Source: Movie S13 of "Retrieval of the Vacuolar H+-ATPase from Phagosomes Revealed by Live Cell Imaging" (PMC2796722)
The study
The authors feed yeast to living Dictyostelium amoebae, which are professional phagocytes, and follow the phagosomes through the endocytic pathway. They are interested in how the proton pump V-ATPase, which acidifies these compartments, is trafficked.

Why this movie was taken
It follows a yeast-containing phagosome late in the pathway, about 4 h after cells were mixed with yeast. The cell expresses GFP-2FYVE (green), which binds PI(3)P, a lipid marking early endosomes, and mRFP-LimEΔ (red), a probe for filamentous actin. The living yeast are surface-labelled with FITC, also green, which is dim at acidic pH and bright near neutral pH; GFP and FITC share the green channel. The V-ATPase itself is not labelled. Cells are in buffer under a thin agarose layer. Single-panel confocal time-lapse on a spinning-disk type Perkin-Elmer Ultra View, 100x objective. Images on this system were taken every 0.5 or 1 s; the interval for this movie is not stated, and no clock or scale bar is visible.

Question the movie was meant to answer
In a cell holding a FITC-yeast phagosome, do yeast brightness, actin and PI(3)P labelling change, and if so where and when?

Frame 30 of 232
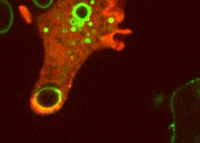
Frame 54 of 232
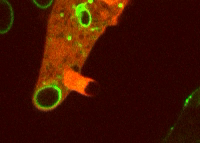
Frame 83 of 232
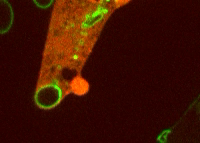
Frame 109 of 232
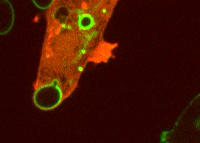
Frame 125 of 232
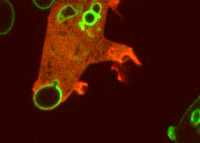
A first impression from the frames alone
Vacuole is driven out to the flank on an actin column, then returns when actin switches sides. The vacuole travels outward with dense actin on its cell-body side (47-60). Actin then surrounds it (67-73), concentrates on its outer side (80-83) and becomes a trailing comet as it crosses the cell (86-100). A reversal of actin polarity on one compartment, with a passage through a ring state, is unusual for a comet-propelled endosome. It could be symmetry breaking in an actin shell, or the plasma membrane seeding new nucleation where the vacuole presses against it.

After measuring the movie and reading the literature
Rocketing vacuole bounces back when actin switches sides
In one amoeba, a vacuole is pushed out into a finger of the cell surface by an actin column, comes part of the way back together with the shortening finger, and then moves inward with most of its actin on the opposite side.

Cause could not be tested here. There is one event, in one cell and one plane, with no nucleator label and no perturbation; 0 of 5 other movies opened contains a comparable protruding vacuole with an actin probe.

What the first reader saw is real. One dark vacuole leaves the yeast phagosome, is driven to the flank with dense F-actin on its cell-body side, pushes out a finger of plasma membrane, returns, and crosses the cell ahead of an actin comet. It stays traceable through its squeeze at the finger's neck, frames 75-82.

Measurement supports the change of actin side but changes the story of the return. Outward, actin lies opposite to motion. The vacuole is furthest out at frame 58. At that time outer actin begins to rise, from about 54 to 90 by frame 60 and 225 by frame 72; the inner signal, partly near display saturation, falls after about 70. At frame 70 there is a near-symmetric ring, and outer exceeds inner from 70-71.

The return has two steps. In frames 58-70 vacuole and fingertip come back together, with actin still denser on the side toward which the vacuole moves; recoil is the natural inference. After a pause, in frames 74-82 the vacuole moves about 16 px inward while the fingertip moves about 1 px, with actin behind it. That fits propulsion. So the return starts about 12 frames (about 12 s, inferred) before the crossover; 'returns when actin switches sides' holds only for the second step.

Plasma membrane contact is my leading explanation, at about even odds. For it, the source states that phagosomes touching the cortex are rocketed away after myosin-IB recruitment. Against it, front actin does not rise for about 12 frames after the vacuole reaches the surface. Shell symmetry breaking, as on beads, remains possible. So does brief opening and reclosure as a macropinosome: no front rim is resolved in frames 46-51 and PI(3)P label follows later, although the authors say no fusion occurs. Actin is also off-axis in frames 91-97.

The authors already report the protrusion and 'rebound' and show both ends in Fig 11B. They do not show the ring, the exchange of sides or the two steps. S10 and S11 show rear tails without this reversal. What remains new is a finer description of one published event, likely related to the known cortex-contact response; interest is modest.

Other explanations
1) Mechanical symmetry breaking in an actin shell, with no role for contact: about 25%. For: near-symmetric ring at frame 70, then one-sided actin. Against: the ring arises by adding outer actin to an existing inner column rather than from a uniform shell. Untested: shell mechanics. 2) The vacuole briefly opens to the outside and recloses as a macropinosome, the actin being cup actin: about 17%. For: in frames 46-51 no distinct front rim is resolved (front maximum lies only 2-3.5 px from the centre), and PI(3)P label appears about 40-50 frames after the ring, close to the one minute stated for a new macropinosome. Against: faint distal crescent by eye; distal front signal 50-57 against a background 95% limit of 45-46 in frames 52-56; authors state that it does not fuse. 3) Two different vacuoles: about 3%; against, continuous frames including the squeeze through the neck at 75-82, though one plane cannot fully exclude it. 4) Elastic rebound for the whole return, about 5%: fits 58-70; does not readily fit 74-82, when the vacuole moves 16 px and the fingertip about 1 px, nor the later comet.

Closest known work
Nearest opened paper: PMC2796722 (source, opened). Same vacuole, same out-and-back path, rear actin tail, and the rule that cortex contact by a phagosome triggers rocketing away. Left as new: only the description of the ring, the exchange of actin sides, and the two-step timing, in one event. Its reference 42 on phagosome rocketing was searched for and not found in the open collection; it is known here only through the source's summary and could contain the same behaviour. PMC2738636 (opened by passages): beads break a symmetric actin shell into a comet; differs because here an existing tail becomes a ring and then lies on the other side. PMC8590015 (opened by passages): new macropinosomes are squeezed inward through gaps in actin and then gain 2xFYVE; mammalian, no prior outward tail. PMC3728924 (opened by passages): tails drive bacteria into membrane protrusions; no reversal in the passages found, but not read in full. PMC3022777 (title and opening only): curvature and actin force in Dictyostelium.

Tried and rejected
Duplicate frames: none. Two vacuoles: judged very unlikely from continuous frames. Threshold area: unusable in most of frames 43-61 because the mask leaks to the outside through the thin front, so no volume claim. First background box overlapped a cell later in the movie and was replaced. Centring error as cause of the crossover time: rejected by jitter. Front rim as proof of closure: failed in frames 46-51. Prompt actin recruitment at first contact: not found.

